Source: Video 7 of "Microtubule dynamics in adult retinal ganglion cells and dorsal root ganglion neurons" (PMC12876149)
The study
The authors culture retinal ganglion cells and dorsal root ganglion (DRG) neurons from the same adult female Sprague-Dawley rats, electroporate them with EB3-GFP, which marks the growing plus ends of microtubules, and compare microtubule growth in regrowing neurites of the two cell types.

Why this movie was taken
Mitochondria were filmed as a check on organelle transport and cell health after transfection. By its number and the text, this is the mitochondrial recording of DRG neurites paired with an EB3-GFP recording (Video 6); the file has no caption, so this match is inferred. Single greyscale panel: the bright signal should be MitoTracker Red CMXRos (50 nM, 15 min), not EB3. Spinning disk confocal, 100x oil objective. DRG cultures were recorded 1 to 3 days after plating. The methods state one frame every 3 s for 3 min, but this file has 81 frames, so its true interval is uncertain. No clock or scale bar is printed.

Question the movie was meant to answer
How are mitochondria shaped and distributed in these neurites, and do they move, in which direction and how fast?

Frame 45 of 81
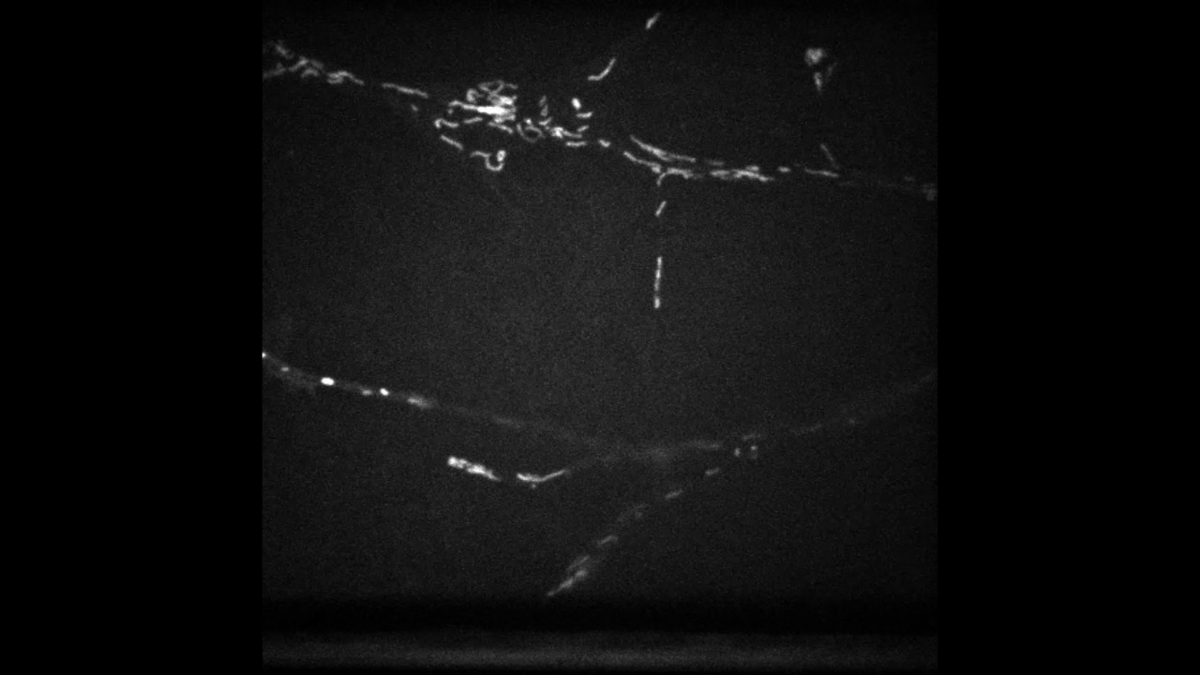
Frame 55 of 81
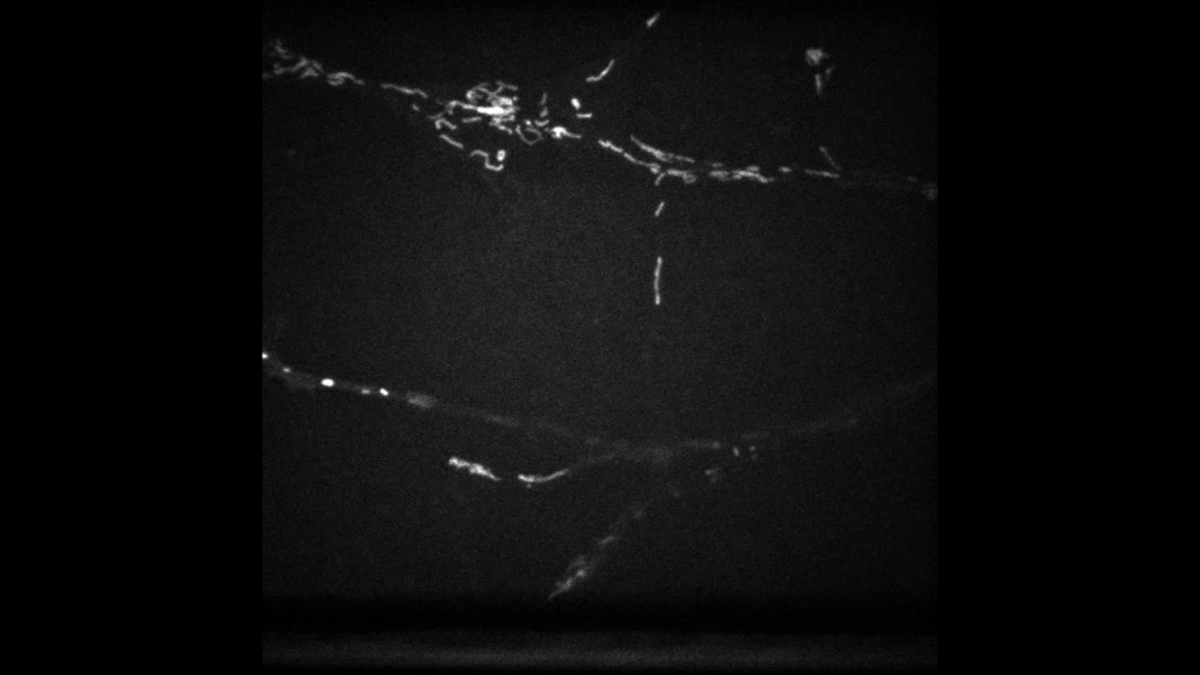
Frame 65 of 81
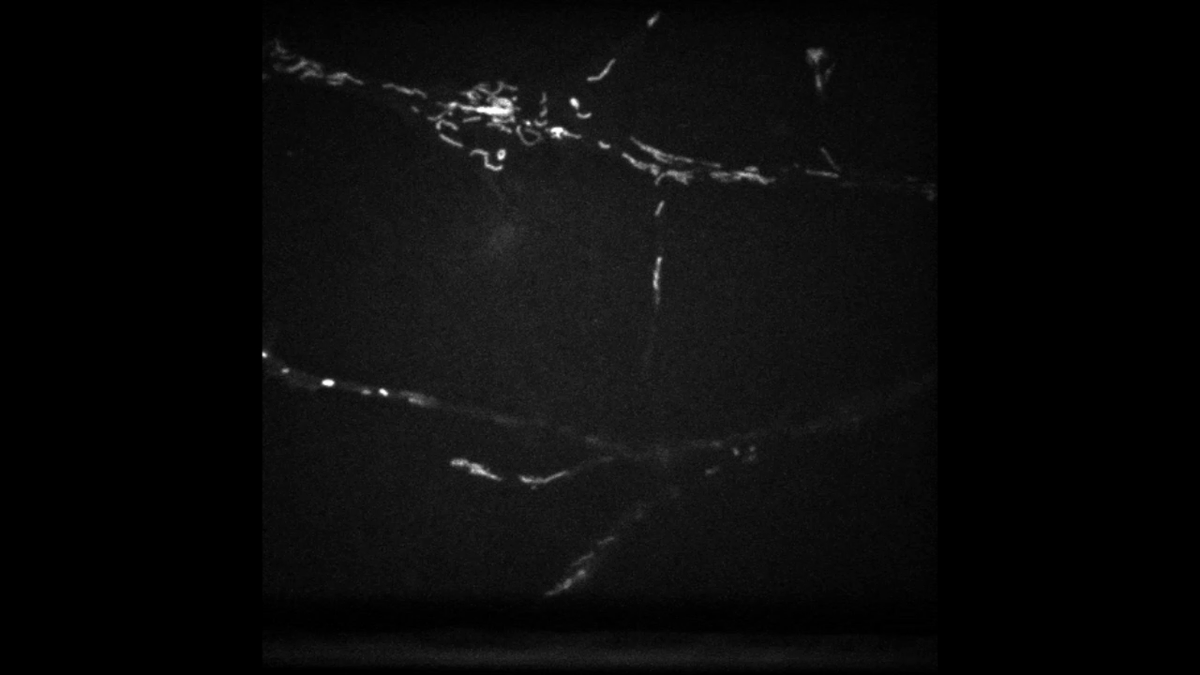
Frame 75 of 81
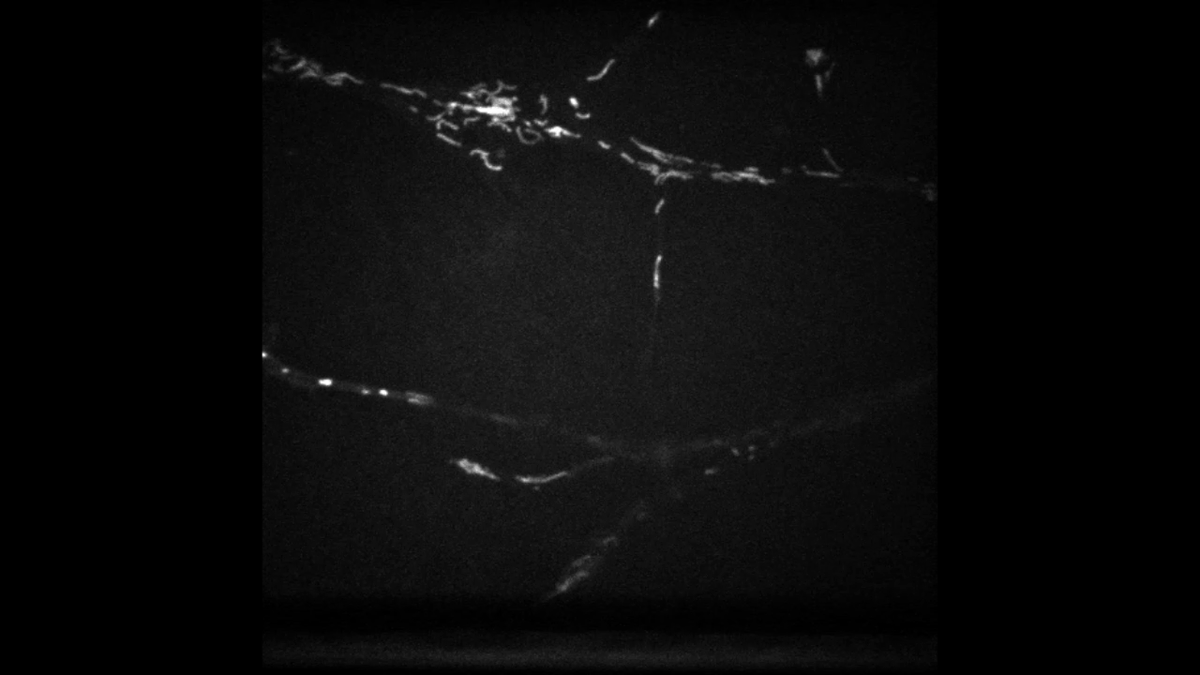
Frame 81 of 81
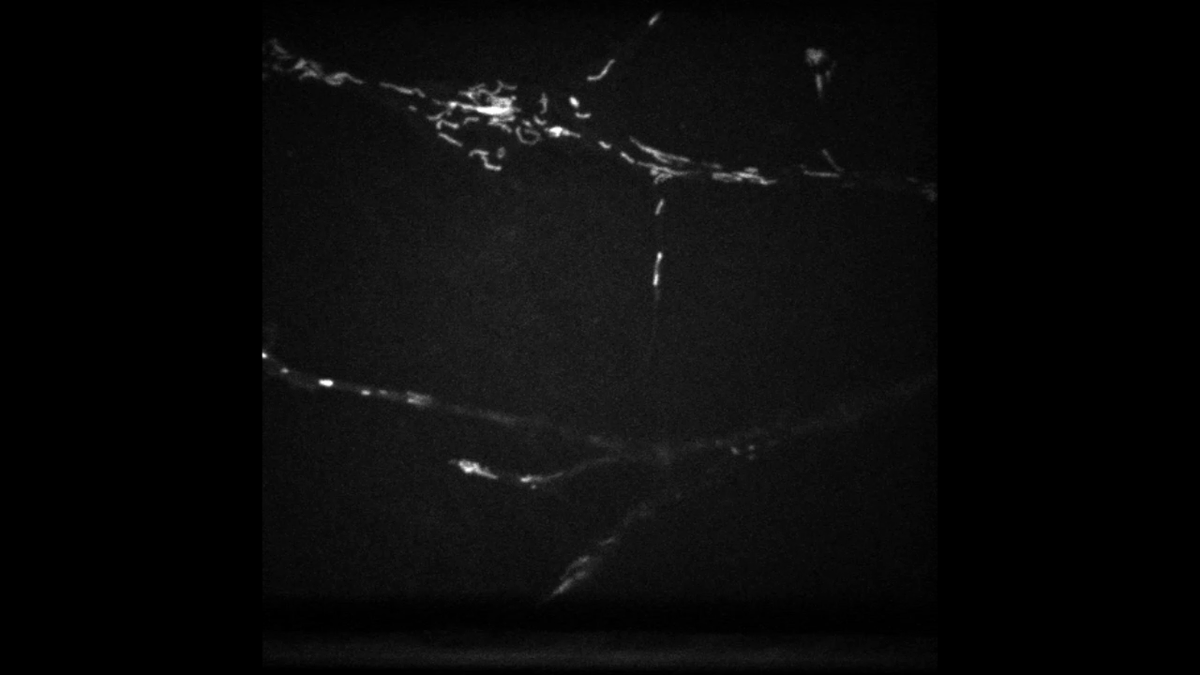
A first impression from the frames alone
A faint process appears to leave the swelling, and a diffuse patch then appears and fades near its end. Seen in frames: from about frame 44 one or two very faint thin lines run outward from the swelling's edge beside the outer curl. Near frame 62 a diffuse patch appears farther out along the same direction. It is clearest around frames 65-69 and weak again by 76. Earlier frames show little there, and the notes do not mention it. Known: growth cones and new collateral branches put out filopodia and thin veils, and in other axons mitochondria gather at branch sites. Inference: the swelling may be sending out a transient branch or veil, with faint cytoplasmic or membrane dye filling it. The swelling would then be a growth-cone-like or branch-forming site whose crowded mitochondria supply it. An out-of-plane cell process, drifting material or EB3-GFP bleed-through are real alternatives. The feature is close to background.

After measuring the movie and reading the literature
Red smudge lacks the nerve branch's green label
In one recording, a faint red smudge really does appear in steps beside a nerve-fibre swelling, but the paired green recording shows that the main thin spike was there from the start and did not grow, and that the smudge carries none of the neuron's green label, so it is not shown to be a new branch and its source is unknown.

First, what could not be tested. The source of the red signal needs a z-stack, transmitted light or a membrane dye, and none exists. This is also one event in one field. One measurement goes against my preferred reading: the signal widens after each of its three steps, as dispersing material would.

The claim was that a faint process leaves a mitochondria-crowded swelling from frame 44 and a diffuse patch appears near its end, perhaps a transient branch or veil.

The faint signals are real. After correcting a stage jump at frames 14-15, averages show two thin red strands beside the outer curl and a patch below. Haze arrives at frames 46-47. The patch then steps up at frame 61, peaks at 66 with 38% over its surroundings, and is still 12% above them at frame 80. Control boxes stay within 4%.

The paired EB3-GFP movie removes the support for a branch. Both channels share the jump and drift, and the Methods say they were recorded together. The swelling is a spread expansion with several filopodia. The left red strand lies on one that is there from the first frames, and its tip stays within 3 px in all 81 frames. The right strand and patch have no EB3. Over the whole patch EB3 is 0.43 counts before and 0.49 during the event, while thin filopodia in the same channel read about 20. Cytoplasm of this transfected neuron should therefore have been seen. An actin veil that excludes EB3 is not ruled out.

Two sources remain open. The preferred one, at about 45%, is stained material from outside this neuron moving into focus: a cell edge or debris. The pattern stays in place, and light out to 140 px jumps in the same frame as the core. Untransfected cells lie near transfected ones in Fig. 2B. The second, at about 28%, is local release of stained membrane or dye. It is favoured by the widening and by fading that bleaching does not explain, since mitochondria keep their brightness. An object leaving focus would also widen and fade, so these data do not separate the two.

Video 5, the only testable control, shows no such event in the 60% of its window that was tested. The passages read do not mention the patch and Fig. 6D does not show it. Filopodia at mitochondria-rich branch sites are known, as is MitoTracker outside mitochondria and its passage between cells. I file it as an artefact of dye not tied to this neuron; that label is a judgement, not a demonstration.

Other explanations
Local release of stained membrane or dye that spreads and sticks to the substrate, from the swelling or another source: about 28%. For: stepwise onset; widening after 3 of 3 steps; core falls 65% from frame 66 to 81 while red within 140 px falls 43%; mitochondria do not fade over those frames (127.0 to 127.9 above background), so bleaching does not explain the loss. Against: the halo rises with the core rather than after it; the fixed pattern persists; summed red is not conserved.
Transient branch, veil or growth cone of the swelling (the reader's): about 12%. For: it abuts filopodia of a spread EB3-rich swelling. Against: no filopodial lengthening, no EB3 in the patch, haze comes first. A thin actin veil that excludes EB3-GFP but takes dye is not excluded.
EB3-GFP bleed-through: about 3% for the patch; possible for the left line.
Background, focus or stage artefact: about 5%. The stage jump is 30 frames earlier, control boxes are flat, EB3 is unchanged. Background does fall late in the movie, but smoothly.
Unknown: about 7%.

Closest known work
PMC13030966 (opened, passages), nearest: MitoTracker leaves astrocytes and reaches neurons with or without contact, partly through material removed by filtering. Same: dye outside labelled cells near neurons. Differs: no live stepwise patch at a neurite. What is left as new is one unexplained red-only event.
PMC10917768 (opened, passages): MitoTracker Red marks non-mitochondrial membrane and passes between cells by contact. Differs: cell lines, no transient patch.
PMC8440873 (opened, passages): review; filopodia and lamellipodia start branches and mitochondria stall there. Same: filopodia on a mitochondria-rich swelling. Differs: no new protrusion is shown here.
PMC8899016, PMC6887118: search results only, not opened.

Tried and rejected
Stage jump and drift as cause. Control boxes (some lie inside the outer halo). First control search masked the field centre and was uninformative, second masked much of it, third covers 89% of the centre in Video 7 and 52% in Video 5. Cross-channel offset hit its search bounds on vertical structures; the lower neurites gave (0, 2) px. Spreading test: single-Gaussian widths differ between fit windows, widening is seen in both, no diffusion constant claimed. Pattern correlation was repeated on base-subtracted images because the first version lacked a pre-event baseline. Filopodium growth: none for the one filopodium measured; the neighbouring filopodia were only inspected.

